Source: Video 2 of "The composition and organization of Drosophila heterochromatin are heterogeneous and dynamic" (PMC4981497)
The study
The authors look for proteins that bind or regulate Heterochromatin Protein 1a (HP1a), the protein that marks the heterochromatin domain, and image where tagged proteins lie in the nuclei of cultured Drosophila cells (mainly the S2 line; the caption does not name the line for this movie).

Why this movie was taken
It is one of the live time-lapse recordings of individual heterochromatin proteins. Cells carry Cerulean-HP1a (blue, heterochromatin domain), YFP-SuUR (green, Suppressor of Under-Replication, the protein under study) and mCherry-PCNA (red, replication marker; the authors use PCNA foci to recognise S-phase and mitosis to tell G1 from G2). Four panels show the same field: top left HP1a, top right PCNA, bottom left SuUR, bottom right merge. Deltavision microscope, 60X oil objective, images deconvolved. The printed clock (h:min:s) runs from about 0:40 to 14:00, about 20 min per frame. Scale bar 5 µm.

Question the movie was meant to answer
Where is SuUR relative to HP1a and to PCNA, and does this change during the cell cycle?

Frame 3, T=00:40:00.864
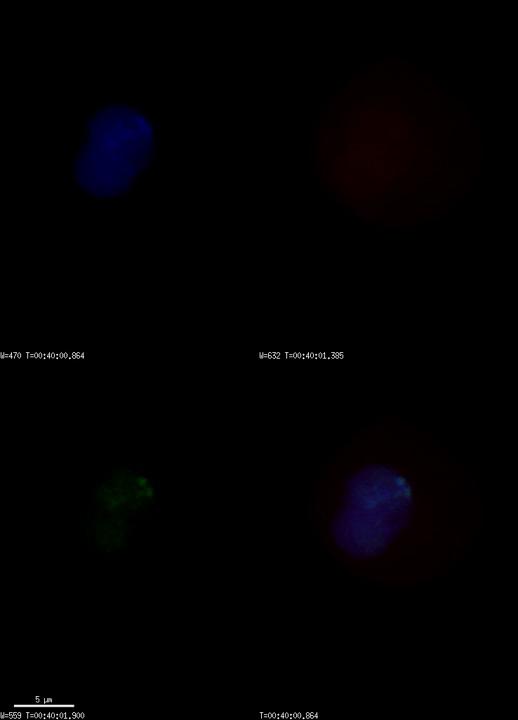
This Drosophila cell is probably leaving G2 and entering mitosis, so its heterochromatin is letting go of HP1a and SuUR. HP1a marks repeat-rich, pericentromeric DNA by binding methylated histone H3 (H3K9me2/3). From other work, SuUR has an SNF2-like domain, stays on heterochromatin and moves dynamically with replication forks, which it slows (PMC6185109). PCNA, the sliding clamp for DNA polymerase, gathers into foci at active forks. The experiment asks whether SuUR stays with HP1a or moves to forks as the cycle proceeds.

At 0:00-0:20 the cell was in interphase. PCNA filled the nucleus smoothly, without foci, and was excluded from a rounded HP1a-poor space, probably the nucleolus. HP1a formed a bright lobed domain, and SuUR covered most of it, closely following HP1a. SuUR therefore held heterochromatin without visible forks.

By 0:40 the HP1a domain has nearly dissolved into an even, elongated nuclear haze, its brightest parts falling to about a third. SuUR has mostly gone, leaving a few foci and a faint haze at one edge. PCNA is spreading into the cytoplasm, so the nuclear barrier is probably already leaky, as in early prometaphase. Loss of both proteins together with this leak makes G2 followed by mitotic entry more likely than G1; a division would confirm it.

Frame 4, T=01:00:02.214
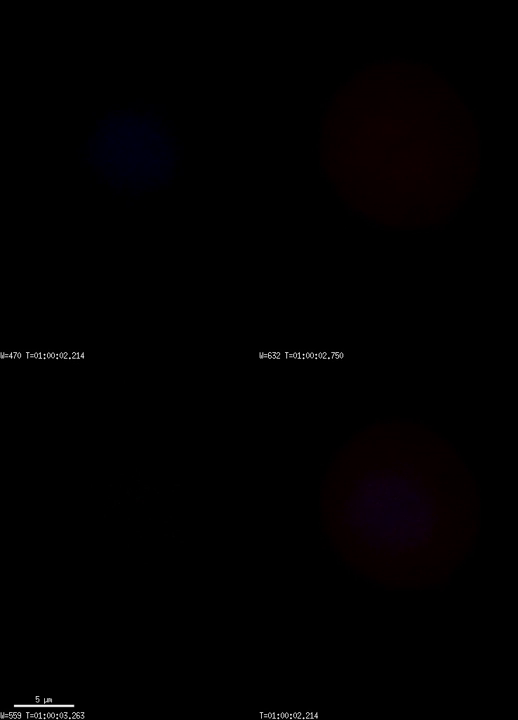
The cell is now well into mitosis, and its chromatin has released nearly all visible SuUR and most HP1a. HP1a survives only as a dim, fuzzy, rounded central cloud, and SuUR has fallen from its last edge foci to specks near background. PCNA is almost equal in nucleus and cytoplasm of a fully rounded cell, so the nuclear barrier that was leaking at 0:40 has now largely opened. The cell's total PCNA has hardly changed, so PCNA has spread out rather than disappeared.

In other work, Aurora B phosphorylates H3 serine 10 in mitosis, which weakens HP1a's hold on methylated H3K9. SuUR may leave because it loses HP1a as a partner or is itself regulated; this frame cannot say which. Spread through the cell, either protein could also be too dilute to see, so absence here does not show destruction. HP1a's persistence in the centre would fit Drosophila mitosis, in which the envelope opens at the poles and membranes later encase the spindle in S2 cells (PMC6003134).

The cell outline in PCNA stays sharp, so defocus alone does not explain the loss. No chromosomes are resolved; two daughter nuclei appearing next would confirm division and place the SuUR-covered heterochromatin of 0:00-0:20 in G2.

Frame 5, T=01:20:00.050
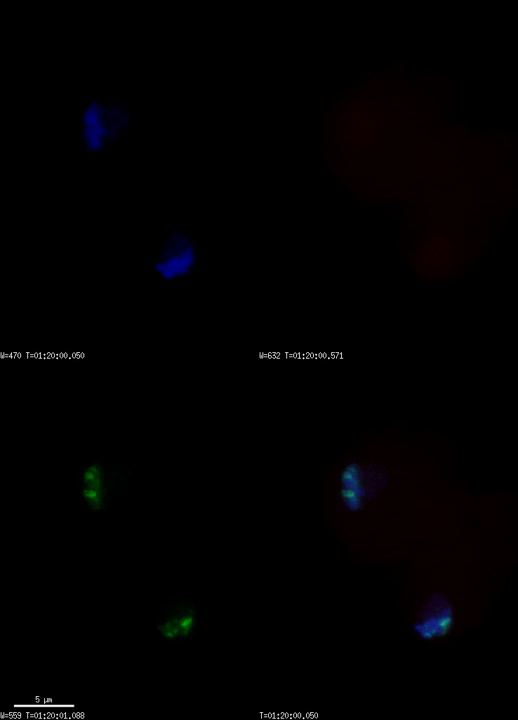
The chromosomes have separated into two daughter nuclei that have reloaded HP1a and SuUR onto their heterochromatin, placing them in late telophase. The cytoplasm still looks joined across a waist. This confirms the mitosis and dates the SuUR-covered heterochromatin of 0:00-0:20 to G2. Each small nucleus carries a dense HP1a band on one side, with fainter HP1a on the other. In the lower daughter the band faces away from the sister, but in the upper it lies to the side. The one-sidedness fits a Rabl arrangement, in which centromeres lead to the poles and the arms trail, if the upper nucleus has since turned.

SuUR has returned as several uneven foci inside the HP1a band, perhaps favouring certain repeats. Its total in the two nuclei already matches the mother's before mitosis, so it was probably dispersed and re-bound rather than destroyed. PCNA is beginning to re-enter both nuclei, more clearly in the lower, without foci, so this reloading apparently needs no active forks. Falling Aurora B activity and H3S10 dephosphorylation probably let HP1a rebind and recruit SuUR, but 20-minute sampling cannot show which arrived first, and compact chromatin would itself intensify both signals.

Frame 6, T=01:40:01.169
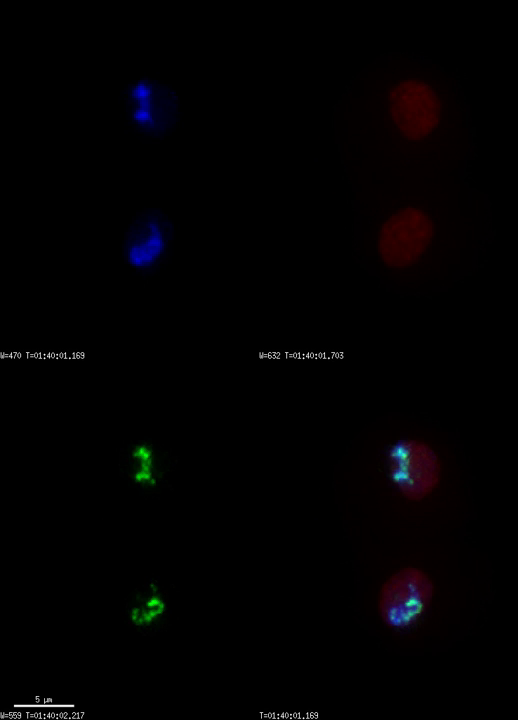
Both daughters have rebuilt working nuclei and are now in early G1. PCNA has moved from a cell-wide haze into two smooth-edged ovals about 4 × 5 µm while the cytoplasm has nearly emptied, so nuclear import through a resealed envelope has probably resumed. PCNA is only finely mottled, without distinct replication foci. Its nuclear rise therefore need not mean S-phase, although very early S with tiny foci cannot be excluded.

As the chromatin probably decondenses, the compact HP1a bands open into lobes: two joined by a narrow bridge in one daughter, a curved mass with a thin extension in the other. HP1a remains on one side of each nucleus, so the mitotic polarity largely persists: it still points away from the sister in the lower daughter and lies to the side in the upper, as at 1:20.

SuUR stays with HP1a but now appears as brighter, beaded chains and arcs, leaving parts of the HP1a domain weakly occupied. It probably accumulates on particular heterochromatic subregions, and it does not follow PCNA through the nucleoplasm.

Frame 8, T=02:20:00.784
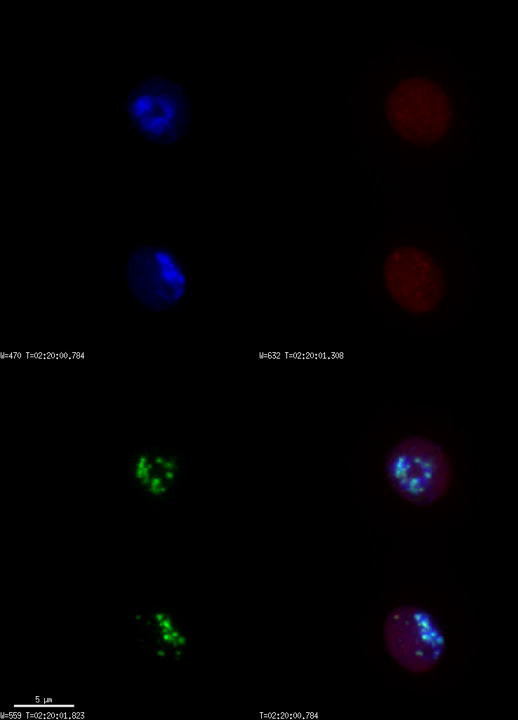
Both daughters are still expanding their nuclei and opening out their heterochromatin, as expected in G1. The upper nucleus has grown from about 4 × 5 to over 5 µm across, and more diffuse HP1a fills both nuclei, probably from continued import or synthesis. In the upper daughter the two HP1a lobes separated around a slit that widened into a ring. The HP1a-poor centre could be a nucleolus, which forms beside pericentromeric rDNA, or the domain may have turned to face us. The lower daughter keeps a one-sided domain that has shifted across the nucleus, probably by rotation.

SuUR's chains have resolved into separate foci that follow these new HP1a shapes, so it probably travels with heterochromatic subregions as they spread. A few weak SuUR foci lie outside the lower daughter's main domain, and one appears to coincide with a tiny PCNA speck. That could hint at early S-phase there, but one faint speck is not a replication pattern; the upper nucleus shows no distinct PCNA foci.

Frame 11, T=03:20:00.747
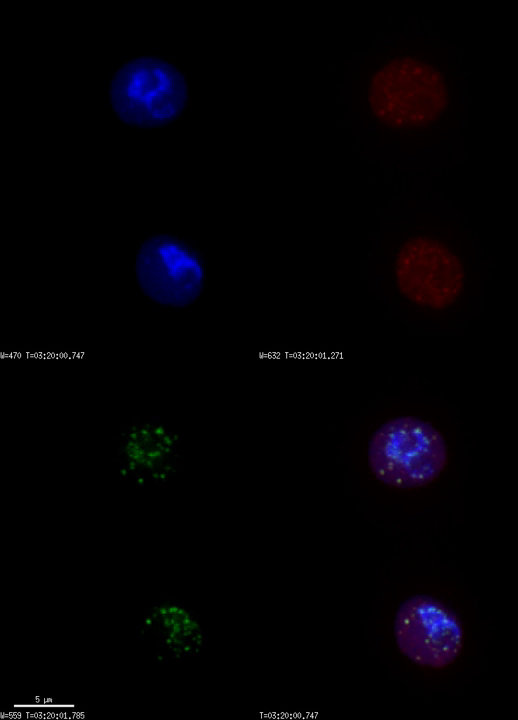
Both daughters have probably entered early S-phase, and part of the SuUR pool has moved to replicating chromatin outside heterochromatin. PCNA has gone from nearly smooth to many small foci scattered through both nuclei. They are faint at 2:40, little more than an hour after telophase, and clear by 3:00. In hindsight, the lower daughter's lone PCNA speck at 2:20 was probably an early sign of this.

SuUR's few bright heterochromatic foci have given way to many smaller, weaker ones, a change already visible at 2:40. About four in five of those outside the HP1a domain coincide with PCNA foci, far more than chance would give. Bleed-through is unlikely, since brighter SuUR foci at 2:20 produced no matching PCNA signal. SuUR is probably being recruited to active forks, drawing on the HP1a-bound pool, although bleaching could add to the dimming. Within HP1a, about half the upper daughter's SuUR foci and most of the lower's also have a PCNA partner, so some forks may already be active in or against heterochromatin; crowding makes this less certain.

HP1a does not follow SuUR outward: its domain stays recognisable while the nuclei exceed 6 µm.

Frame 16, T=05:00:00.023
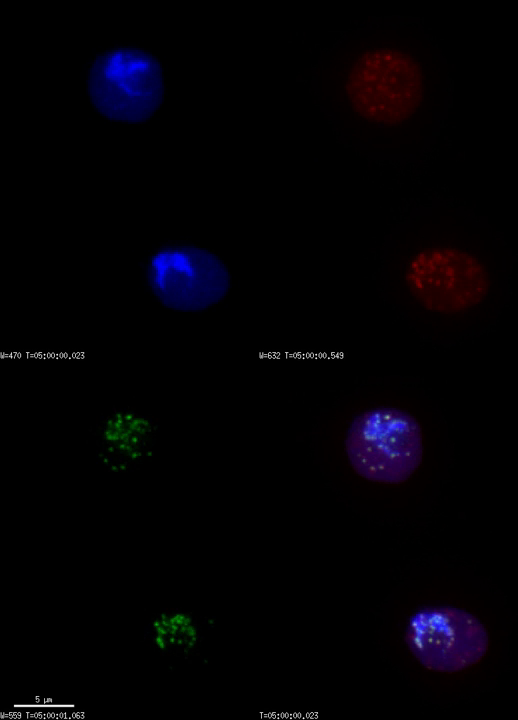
Both daughters remain in S-phase, and the lower one is now probably replicating heterochromatin, ahead of its sister. Its PCNA foci were scattered through the nucleus. By about 4:40 they were gathering on the HP1a side, and now the brighter ones crowd within and beside the HP1a domain, leaving weaker foci elsewhere. This fits early-firing euchromatin giving way to later-replicating repeats, and the earlier PCNA speck in this daughter also suggested a head start.

SuUR changes with the forks: most of the lower daughter's outlying SuUR foci are gone, and its remaining foci, somewhat brighter, cluster where HP1a and PCNA overlap. Others coincide with PCNA in the HP1a-poor bay under the HP1a arch, possibly next to a nucleolus. This recovery makes bleaching a weaker explanation for the earlier dimming.

The upper daughter still has dispersed PCNA foci, several paired with SuUR outside HP1a. Its HP1a ring has become a branched mass, through remodelling or rotation.

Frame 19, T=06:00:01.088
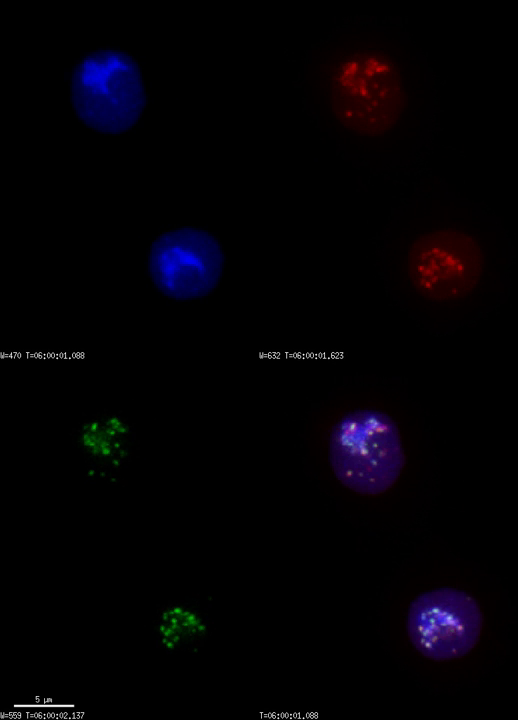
Both daughters are now replicating mainly heterochromatin, with the upper one having followed its sister by only about 20-30 minutes. The lower daughter's PCNA gathered strongly in the HP1a domain by 5:20, the upper's by 5:40, its foci becoming fewer, larger and brighter by 6:00. The lower daughter has lost nearly all outlying PCNA foci. Forks in compact, neighbouring repeats probably merge optically into these coarse late-S foci.

SuUR also forms fewer, coarser foci in the upper nucleus, and in both daughters many overlap PCNA inside HP1a. The match is incomplete: some PCNA foci at one side of the upper domain carry little SuUR, so SuUR may load only at certain forks or stages. A few SuUR-PCNA pairs persist far from the upper HP1a mass, perhaps at late-replicating chromosome-arm regions like those SuUR binds in polytene chromosomes.

HP1a remains enriched as forks work within its domain, so replication causes no wholesale loss, though local, brief release would escape detection.

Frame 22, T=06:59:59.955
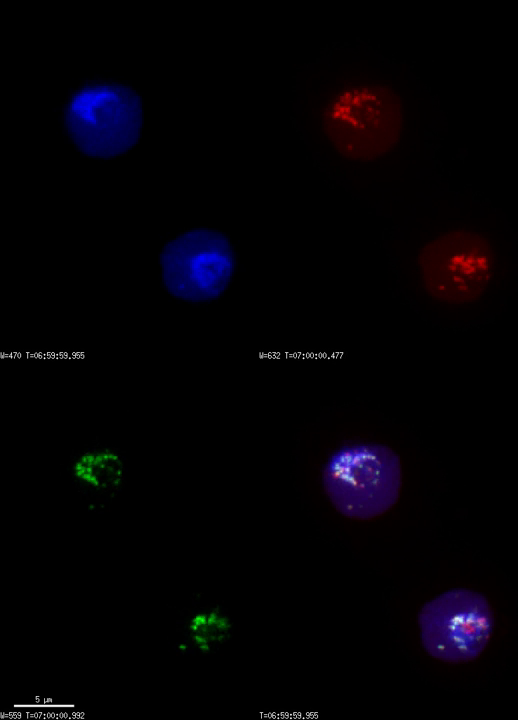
Both daughters are now deep in late S-phase, and the upper one has completed its shift: nearly all its dispersed PCNA foci are gone, leaving many small foci packed into the HP1a domain. One weak SuUR-PCNA pair persists far outside, probably a late-replicating site on a chromosome arm. PCNA and SuUR also outline a round HP1a-poor space beside the domain, possibly a nucleolus bordered by pericentromeric repeats.

In the lower daughter PCNA has coarsened into larger, partly merged clusters, and the domain has moved to the opposite side of the nucleus, probably by rotation. SuUR overlaps PCNA in several bright foci, including one detached from the main domain, but is weak over a prominent PCNA cluster about 1 µm across at the domain's centre. SuUR is therefore not simply a component of every fork. HP1a dips slightly there yet stays about twice the nucleoplasmic level, so the cluster appears to lie within heterochromatin, unless overlapping layers mislead. That region may lack particular repeats SuUR needs; replicating rDNA could also explain the exception, but no nucleolar marker tests that. HP1a stays enriched around the forks.

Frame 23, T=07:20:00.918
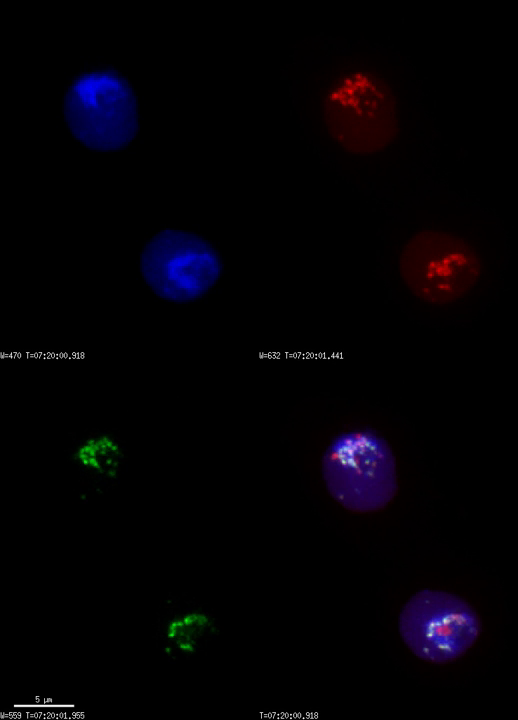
Both daughters are still replicating heterochromatin, and the lower one is probably finishing some stretches before others. Its PCNA foci have thinned along the outer side of the domain, and the once-bright detached PCNA-SuUR pair has dimmed, as expected if local forks finish and unload PCNA, though rotation or focus could contribute.

SuUR in this daughter now traces a nearly continuous arc along HP1a-rich chromatin, largely overlapping PCNA. The central PCNA cluster has persisted for 20 minutes with almost no SuUR, so the earlier mismatch was not a momentary lag in loading. That chromatin probably lacks what SuUR needs to bind, despite active replication.

The upper daughter's PCNA foci are coarsening, following its sister's course. Most pair with SuUR, but a bright one at the domain's edge does not, and the remote pair on a probable chromosome arm is fading. HP1a remains enriched in both.

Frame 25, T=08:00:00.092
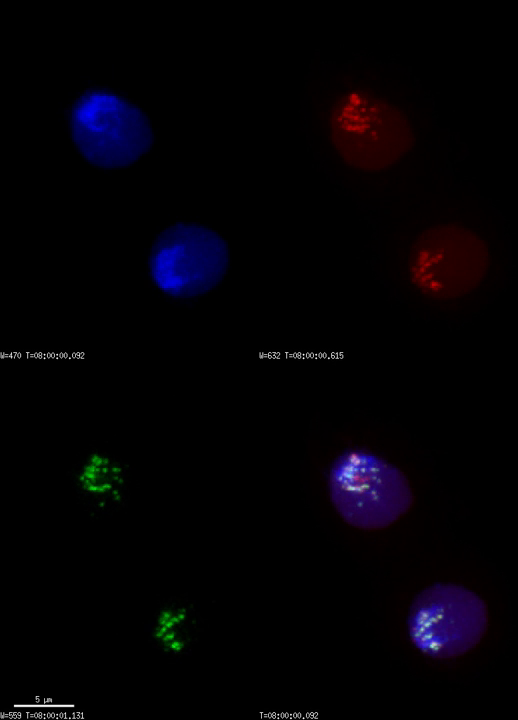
Both daughters are still in late S-phase, and the SuUR-poor replication seen in the lower one now looks like a transient phase rather than a permanent exception. Its central PCNA cluster lasted until 7:40 and is gone by 8:00, leaving short rows of foci in which nearly every PCNA focus carries SuUR within HP1a-rich chromatin. The cluster's forks have probably finished and unloaded PCNA. SuUR loading there late is an alternative, and the domain's swing to the nuclear edge, probably by rotation, prevents tracking individual foci.

The upper daughter now shows a similar arrangement: by 7:40, and more clearly at 8:00, a SuUR-poor PCNA cluster lies amid SuUR-bearing foci, at a local dip in HP1a. Its appearance in both sisters, about 40 minutes apart, suggests that a particular chromatin region replicates with little SuUR, possibly rDNA or one block of repeats. This daughter's earlier SuUR-poor edge focus has faded, while HP1a stays enriched in both domains.

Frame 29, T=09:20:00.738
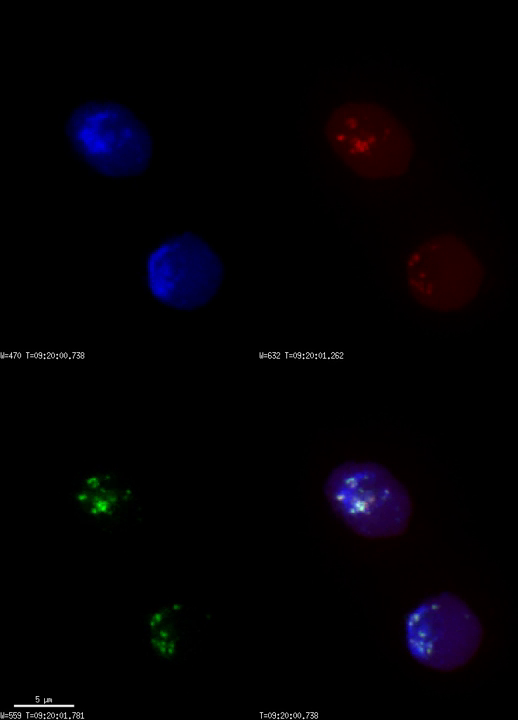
Both daughters are running down late S-phase, and the lower one is closest to finishing. Its PCNA foci have become fewer and much fainter since about 9:00, as expected when forks finish and unload the clamp. Its SuUR foci have dimmed less, still mostly on the remaining PCNA sites within HP1a-rich chromatin, so PCNA per SuUR focus has fallen by roughly a third since 8:00. SuUR may therefore outlast the forks, consistent with its hold on the mother's G2 heterochromatin when no PCNA foci were visible.

The upper daughter's SuUR-poor PCNA cluster was most striking at 8:20, persisted to 8:40, then faded, leaving only a faint trace. Its sister's cluster also disappeared, which strengthens the idea of a region that replicates in a limited window with little SuUR. The brightest PCNA cluster now carries strong SuUR; it probably derives from the SuUR-rich row beside the old cluster, but late SuUR loading remains possible because the domain has also rearranged.

HP1a stays enriched in both nuclei, though the upper domain has opened into several lobes.

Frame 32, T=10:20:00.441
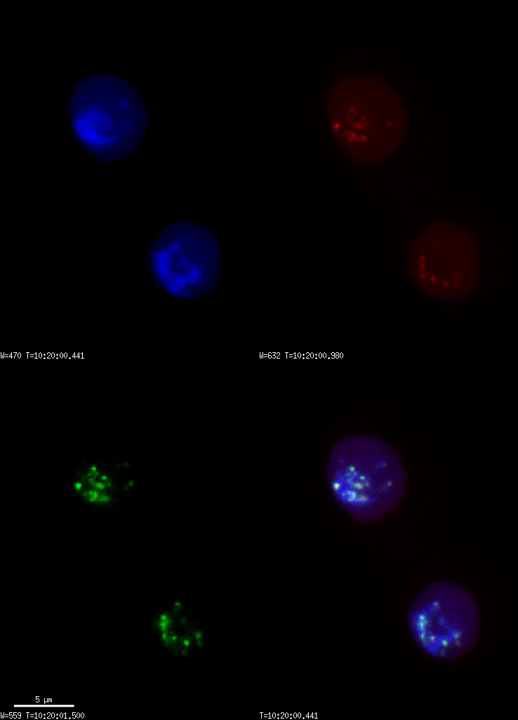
Both daughters are still in a drawn-out late S-phase, with a shrinking set of heterochromatic sites replicating. In the upper daughter, the bright PCNA cluster has broken down into fewer, smaller foci, probably as neighbouring forks finish and unload the clamp. SuUR sits on most of them, including the brightest, at the domain's edge. A faint SuUR-poor PCNA patch was still visible at 10:00 but is no longer distinct, consistent with that region finishing.

The lower daughter has not finished, so its dimming at 9:20 overstated how close it was: several weak but distinct PCNA foci remain an hour later. They lie along HP1a chromatin that has opened, or turned toward us, from an edge crescent into a horseshoe around an HP1a-poor space, possibly a nucleolus. SuUR beads the same arc, and its strongest foci still coincide with PCNA foci. Across the arc PCNA is nevertheless low relative to SuUR, and lower than at 9:20, so SuUR is probably being retained at sites where fewer and fewer forks remain.

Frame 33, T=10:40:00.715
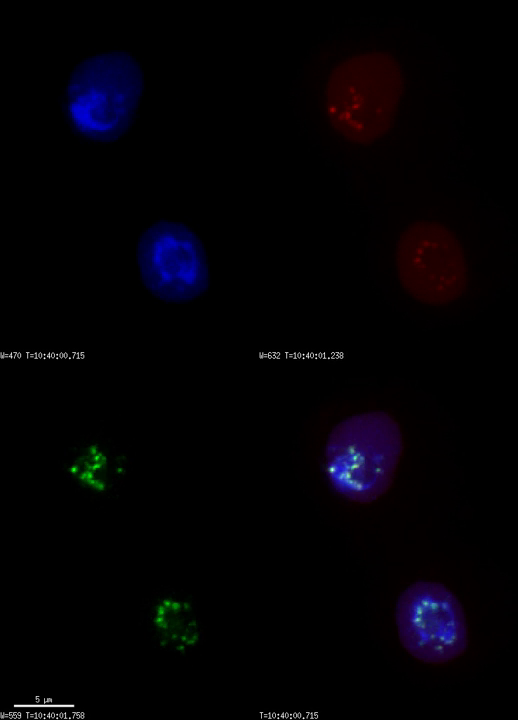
Both daughters are still in late S-phase, replicating a slowly shrinking set of heterochromatic sites. In the lower one, weak PCNA foci persist around HP1a chromatin that has gone from an edge horseshoe to a nearly closed ring inside the nucleus. The nucleus has probably rotated to present the domain face-on, since remodelling this extensive within 20 minutes is less likely. The upper daughter's HP1a now also curves around a rounded HP1a-poor space, consistent with pericentromeric repeats wrapping a nucleolus in both sisters.

SuUR beads the lower ring. Its main foci carry PCNA on both arcs, and on the weaker arc both signals drop together, so the difference between arcs does not show SuUR outlasting forks. Only a few of the faintest SuUR foci there lack clear PCNA. In the upper daughter, most SuUR still overlaps PCNA, including at the persistent bright edge focus and at the small outlying site. SuUR's gain there relative to PCNA is slight, so lingering SuUR remains a possibility rather than a finding at this site.

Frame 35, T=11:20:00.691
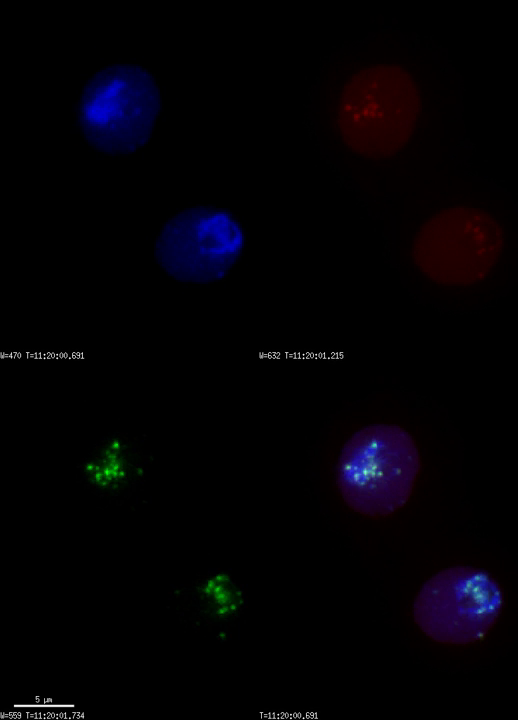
Both daughters are still in the tail of late S-phase, with forks gradually finishing across heterochromatin while SuUR largely stays in place. In the upper daughter, PCNA foci have become smaller and dimmer. A SuUR-rich focus at the domain's edge, probably the bright one of 10:40, persists at roughly half its earlier PCNA level, so replication there seems to be waning rather than over. SuUR still forms many distinct foci within HP1a, most over the remaining weak PCNA, and total SuUR in this nucleus has not fallen. That imbalance modestly supports SuUR outlasting forks. The small outlying site adds nothing, because PCNA and SuUR have dimmed there together.

In the lower daughter, the HP1a ring has moved to the nuclear edge, probably by rotation. Its HP1a-poor centre persists through this move, so it is probably a real compartment. One detached site near the nuclear edge carries PCNA, SuUR and a little HP1a, probably a late-replicating block outside the main domain. Very faint SuUR specks elsewhere lack clear PCNA partners, but are too weak to establish fork-free binding.

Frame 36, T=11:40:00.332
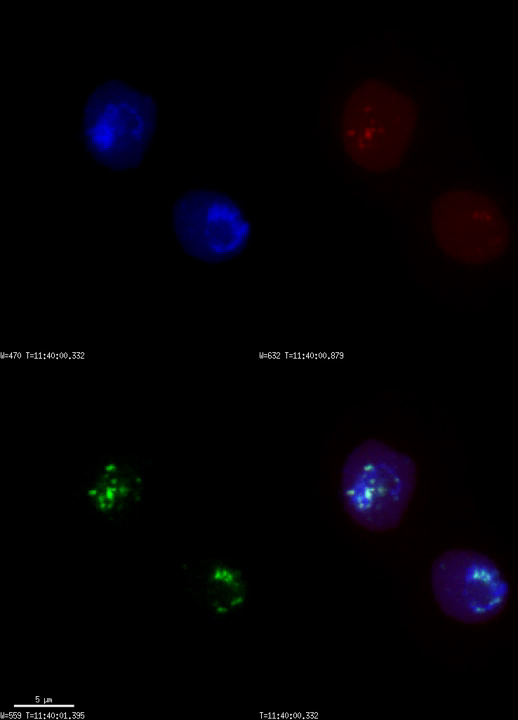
The lower daughter is probably closing out S-phase while its sister still replicates a few heterochromatic sites. In the lower one, PCNA has dwindled to a short, faint row on one arc of the HP1a ring, with only traces elsewhere. SuUR is strongest over that row, yet also keeps distinct foci on the opposite arc, where PCNA is nearly gone. This is so far the clearest sign that SuUR stays on heterochromatin after forks unload PCNA, though weak residual PCNA remains. The detached late-replicating site is no longer separate; it may have rotated against the ring or out of focus.

The upper daughter keeps fewer PCNA foci, the brightest a compact, SuUR-rich cluster in dense HP1a, perhaps neighbouring forks brought together by rotation. Its HP1a also extends as a thin loop around an HP1a-poor space, probably a nucleolus. Weak SuUR foci on that loop lack clear PCNA, so SuUR there may be bound without active forks.

